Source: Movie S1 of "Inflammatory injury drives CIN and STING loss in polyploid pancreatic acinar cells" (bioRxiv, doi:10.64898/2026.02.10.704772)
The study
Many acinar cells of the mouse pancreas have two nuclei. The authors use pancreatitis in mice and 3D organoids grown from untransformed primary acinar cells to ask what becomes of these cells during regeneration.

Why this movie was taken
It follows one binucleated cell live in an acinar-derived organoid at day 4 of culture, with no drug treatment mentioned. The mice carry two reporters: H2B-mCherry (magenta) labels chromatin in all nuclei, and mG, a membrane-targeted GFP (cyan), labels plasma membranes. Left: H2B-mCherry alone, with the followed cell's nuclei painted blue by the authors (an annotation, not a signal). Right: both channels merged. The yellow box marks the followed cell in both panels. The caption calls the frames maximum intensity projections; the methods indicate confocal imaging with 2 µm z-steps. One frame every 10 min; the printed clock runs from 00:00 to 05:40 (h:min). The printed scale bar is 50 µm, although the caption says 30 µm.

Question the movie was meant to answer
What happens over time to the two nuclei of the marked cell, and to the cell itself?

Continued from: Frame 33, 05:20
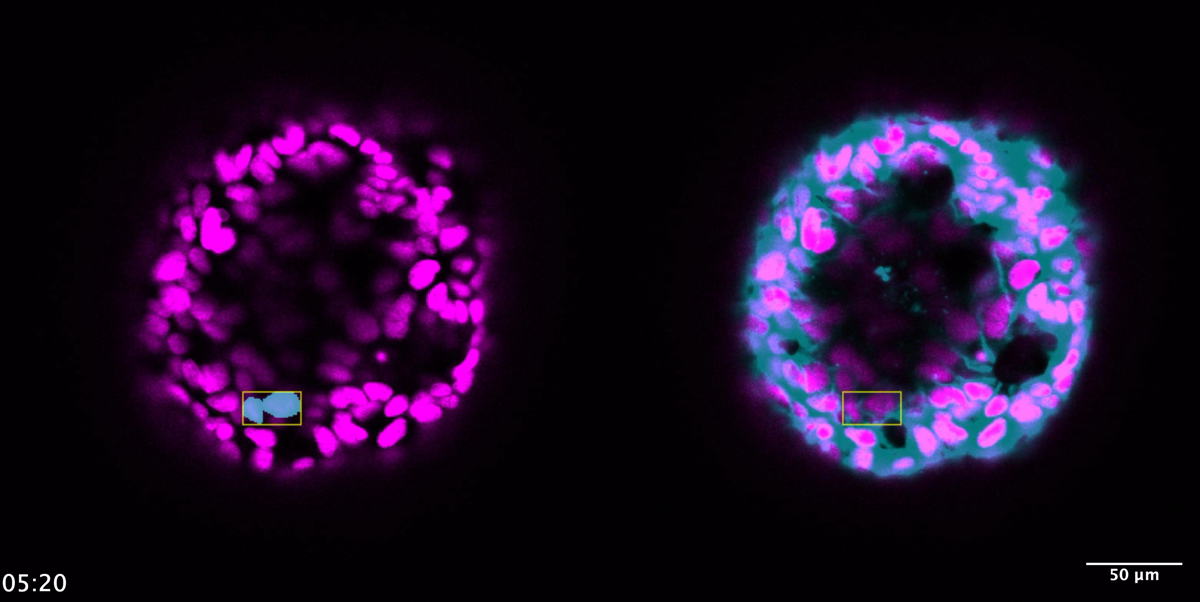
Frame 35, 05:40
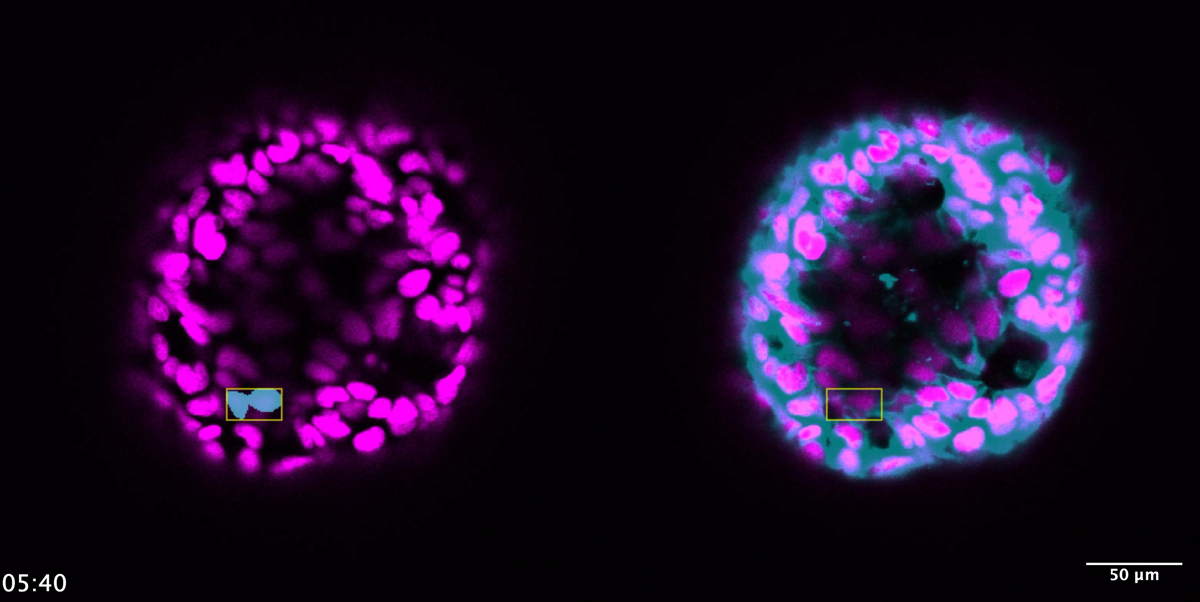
The marked cell's progeny are now in early interphase, an hour after their chromosomes were seen apart. Two dim, diffuse H2B-mCherry nuclei persist, with no recondensation, fragments or visible third nucleus. Their approach has nearly stopped at about 13–14 µm between centres, so this looks more like daughters settling as neighbours than nuclei fusing. The rolling cyst carries them together another 10 µm or so, and changes in outline shape track depth as much as nuclear form.

Overall, two nuclei entered mitosis, shared what looked like one plate, and gave two nuclei, probably one per daughter with a doubled genome. The mG line between them stays visible, though fainter as the pair sinks out of focus, which supports completed partition over a cell that failed cytokinesis. A late regression after the movie is not excluded, and ploidy needs a DNA measurement.

Near the septated cavity, a small, compact H2B-mCherry body dims beside a fainter speck. It is possibly pyknotic debris from a dying cell, although drift out of focus would also dim it. At 05:30 a round, granular mG-positive body about 10 µm wide, without H2B-mCherry, appears inside the cavity and remains at 05:40. It could be shed membrane or the remnant of a dead cell, newly released or rolled into focus.

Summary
Acinar-derived cells form a hollow, proliferating epithelial cyst around a dark, probably fluid-filled lumen. The cyst first turns in the image plane, then rolls as its axis tilts from about 00:40, carrying cells through the focal plane, while other cells in its wall appear to divide (about 00:10–00:40, 00:50–01:10 and 02:00–02:20). The marked cell stays in interphase for almost four hours. Its paired nuclei are faintly resolved by 01:30–01:50, clear by 03:00, and remain smooth and in contact until about 03:50. Its chromatin then turns granular at 04:00, forms one compact mass at 04:10 and a single plate-like bar within one rounded cell at 04:20–04:30, and lies in two masses about 20 µm apart at 04:40. The likeliest mechanism is one bipolar spindle gathering both nuclei's chromosomes after envelope breakdown, although neither spindle nor envelope is labelled. mG narrows to a waist between the masses at 04:50 and forms a thin line between the nuclei from 05:00. By 05:40 two rounder, dimmer nuclei settle about 13–14 µm apart, consistent with mitotic exit, although depth also dims them.

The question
The movie answers this well for the nuclei and largely for the cell. The two nuclei do not persist unchanged: their chromatin appears to merge in one mitosis and separate into two groups, giving two nuclei. The key frames are 03:00–03:50 (paired nuclei, no mG line between them), 04:00–04:30 (condensation and a single plate), 04:40–04:50 (segregation and furrowing) and 05:00–05:40 (new nuclei with mG between them). The cell most likely becomes two mononucleated daughters, each with a mixed, doubled genome. The mG line makes failed cytokinesis unlikely, but abscission is not resolved and later regression cannot be excluded. Ploidy is not measured.

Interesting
1. *Orderly division despite possible extra centrosomes.* A binucleated cell may enter mitosis with four centrosomes, and binucleated hepatocytes can divide multipolarly into more than two daughters (PMC7843634). Yet I see one plate, two masses and no lagging chromatin. The cell may cluster or lose extras. The two-way split is fairly certain, the mechanism a guess. Centrin and tubulin imaging, with inhibition of the clustering kinesin HSET, would test it.

2. *Changing rotation.* The marked cell first moves about 13 µm one way, reverses near 00:40, is carried some 80 µm along the wall by 04:00, and its progeny then travel back about 25 µm between 04:50 and 05:40. Each change is shared by nuclei across the cyst: in-plane turning gives way to rolling, which nearly stops around 04:10 before resuming in a new direction. The axis therefore changes, for reasons unknown. Mammary alveoli, by contrast, rarely reverse (PMC10903482). 3D tracking and actomyosin or integrin inhibition would help.

3. *Cavities in the wall.* mG-bounded cavities are conspicuous by 04:50 and 05:40, one partly septated and, from 05:30, holding an mG-positive body without H2B-mCherry. They could be secondary lumens joining the main one, vacuoles or gaps left by dying cells. Their presence is clear, but growth is uncertain because of rolling. Full z-stacks with apical markers and caspase-3 would distinguish these.

